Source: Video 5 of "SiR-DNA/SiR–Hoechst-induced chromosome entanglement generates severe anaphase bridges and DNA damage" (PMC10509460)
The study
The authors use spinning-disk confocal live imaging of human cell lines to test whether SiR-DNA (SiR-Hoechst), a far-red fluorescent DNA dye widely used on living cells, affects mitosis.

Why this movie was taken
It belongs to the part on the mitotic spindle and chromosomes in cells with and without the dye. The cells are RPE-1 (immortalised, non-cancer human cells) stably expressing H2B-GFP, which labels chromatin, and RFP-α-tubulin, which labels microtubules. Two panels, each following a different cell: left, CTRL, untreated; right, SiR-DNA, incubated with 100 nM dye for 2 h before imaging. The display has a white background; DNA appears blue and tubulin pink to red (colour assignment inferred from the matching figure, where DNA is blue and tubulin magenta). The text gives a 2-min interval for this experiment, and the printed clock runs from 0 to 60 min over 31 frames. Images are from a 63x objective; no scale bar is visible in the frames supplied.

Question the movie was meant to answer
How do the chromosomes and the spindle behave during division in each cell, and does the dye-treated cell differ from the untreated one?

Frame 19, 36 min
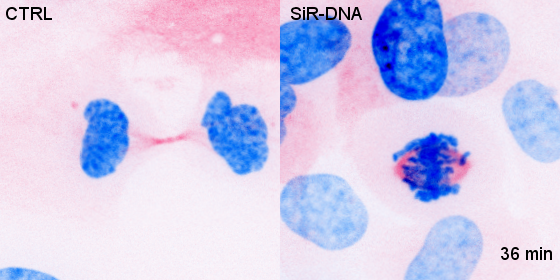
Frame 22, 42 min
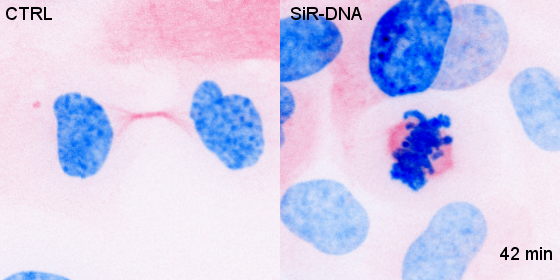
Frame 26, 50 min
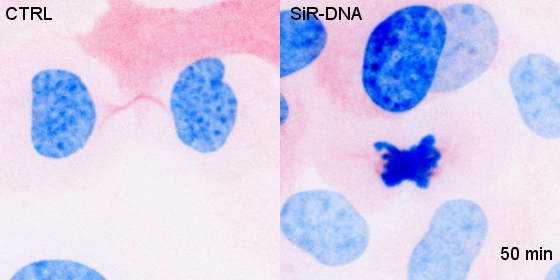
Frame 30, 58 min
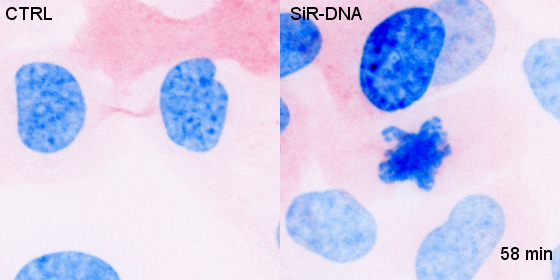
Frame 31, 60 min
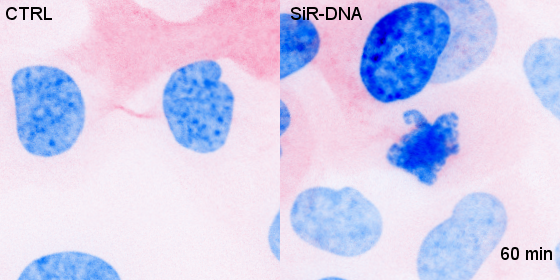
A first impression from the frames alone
Chromatin is pulled along the spindle and the cell furrows, but the sisters never part. Seen: between 46 and 50 min the treated chromatin lengthens along the spindle, narrows across it and takes a pinched, four-cornered shape while the cell waist draws in. No gap opens. The untreated cell went from plate to two clear sets in one 2-min interval. Known: furrowing normally follows APC/C activation and falling Cdk1 activity. Inference: the cell started anaphase with sisters still joined along much of their length, by DNA entanglement or uncleaved cohesin. Failure of nearly every chromosome is more striking than a few lagging chromosomes. With one cell per condition, a spontaneous or light-induced failure stays possible.

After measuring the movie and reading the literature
Dyed chromosomes tangle and fail to separate
In the one dye-treated cell of this movie the chromosomes compact and the cell starts to pinch, but the mass never splits in two; this is the main result the source paper already reports, counts and shows with this very cell.

A human cell normally splits its paired chromosomes within minutes and then pinches between the two sets. The one untreated cell here does so: one plate at 18 min, two sets at 20 min, outer width growing from 64 to 130 px in two frames.

What cannot be tested in this movie comes first. There is no marker for separase, cyclin B1 or kinetochores, so the cause of the failure is not seen. The furrow is mainly judged by eye; a brightness test supports ingress from the lower side at 48 min but is inconsistent afterwards and weak on the upper side.

What is seen, in one treated cell: between 44 and 48 min the chromatin shrinks across the spindle from 77 to 53 px, becomes a dense block, then takes a notched, four-cornered outline. It stays one connected piece in 8 of 8 frames from 46 to 60 min, also in a channel with less saturation, where the control splits cleanly. Two parts of the first description are weaker than written. The lengthening is about 10 px and stays within widths already seen in metaphase, and the notch changes the outline without thinning the chromatin in the middle beyond metaphase values. Later the chromatin pales, which fits exit from mitosis.

By eye, the treated cell fails to separate in 5 of 5 other movies, across four cell lines, and 5 of 5 controls separate. Segmentation confirms a joined mass at the end in 4 of 5; in V4 a neighbour touches it. These are chosen examples, so rates come from the paper.

The paper reports this as its main result. It describes bridges joining apparently all chromatids and obstructing segregation and cytokinesis. It finds severe bridges in 48% of RPE-1 cells with dye and 640 nm light at 2-min intervals, and none without either. Figure 3A prints this cell at these minutes, and 3C plots the blocked spindle elongation. In U2OS, centromeres separate in about 75% of severe-bridge cells, which favours arm entanglement over uncleaved cohesin, though about 25% keep some centromeres in the middle. So the first reader's inference is supported; its light-alone or spontaneous alternative is answered by the paper's controls; cohesin is disfavoured but untested.

Outside the paper, aborted anaphases of the same kind follow loss of SRBD1, and topoisomerase II inhibition without PICH gives non-disjunction with aborted cytokinesis.

Nothing in the finding is left as new. My earlier remark that the furrow relaxes is withdrawn, and early paling of the rim may be only thickness.

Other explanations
1) Uncleaved cohesin / failed separase, about 7%: would also give furrowing without separation and is not directly tested anywhere. Against: centromeres separate in most severe-bridge U2OS cells and 640 nm light on dyed DNA is needed. 2) Spontaneous or light-alone failure, about 2%: no severe bridges in irradiated undyed RPE-1 or in dyed cells without 640 nm; 48% with both. 3) Slippage, with furrowing but no true anaphase onset, about 3%: against, sharp compaction then paling; not excluded in this cell without a cyclin B1 or kinetochore marker. 4) Display saturation or projection hiding a gap, about 1%: for, 67-75% of pixels are saturated in red; against, the green-derived channel shows one piece at all thresholds tested up to 210.

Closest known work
Nearest: PMC10509460 (the source, opened): same cell, same conclusion; nothing is left as new in the finding. PMC11830093 (SRBD1, passages opened): chromatids briefly pulled poleward, massive entanglements stop separation, masses collapse together and decondense; same kind of phenotype, different cause (SRBD1 loss, less topo II alpha on chromosomes). PMC4686863 (PICH, passages opened): topo II inhibitor in PICH-null chicken cells gives sister non-disjunction and aborted cytokinesis; no dye. PMC5962532 (SiR-Hoechst, passages opened): DNA damage and G2 delay from the dye; no massive bridges in the passages read. PMC6706241 (abstract only): mitotic exit depends on chromosome separation through Aurora B and Cdk1.

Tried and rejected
Repeated or spliced frames: none. Gap hidden by saturation: green-derived threshold sweep found none, while the control splits in the same test. Real stretch along the spindle: not supported, width stays in the metaphase range. Pinch as a deficit of chromatin at the middle: not supported, dip is within metaphase values. Furrow regression by 60 min: not supported, withdrawn. Automatic cell-edge tracing: unstable, not used. Fig 2 as an independent RPE-1 example: probably the same cell. Rim-first decondensation: not separable from thickness.

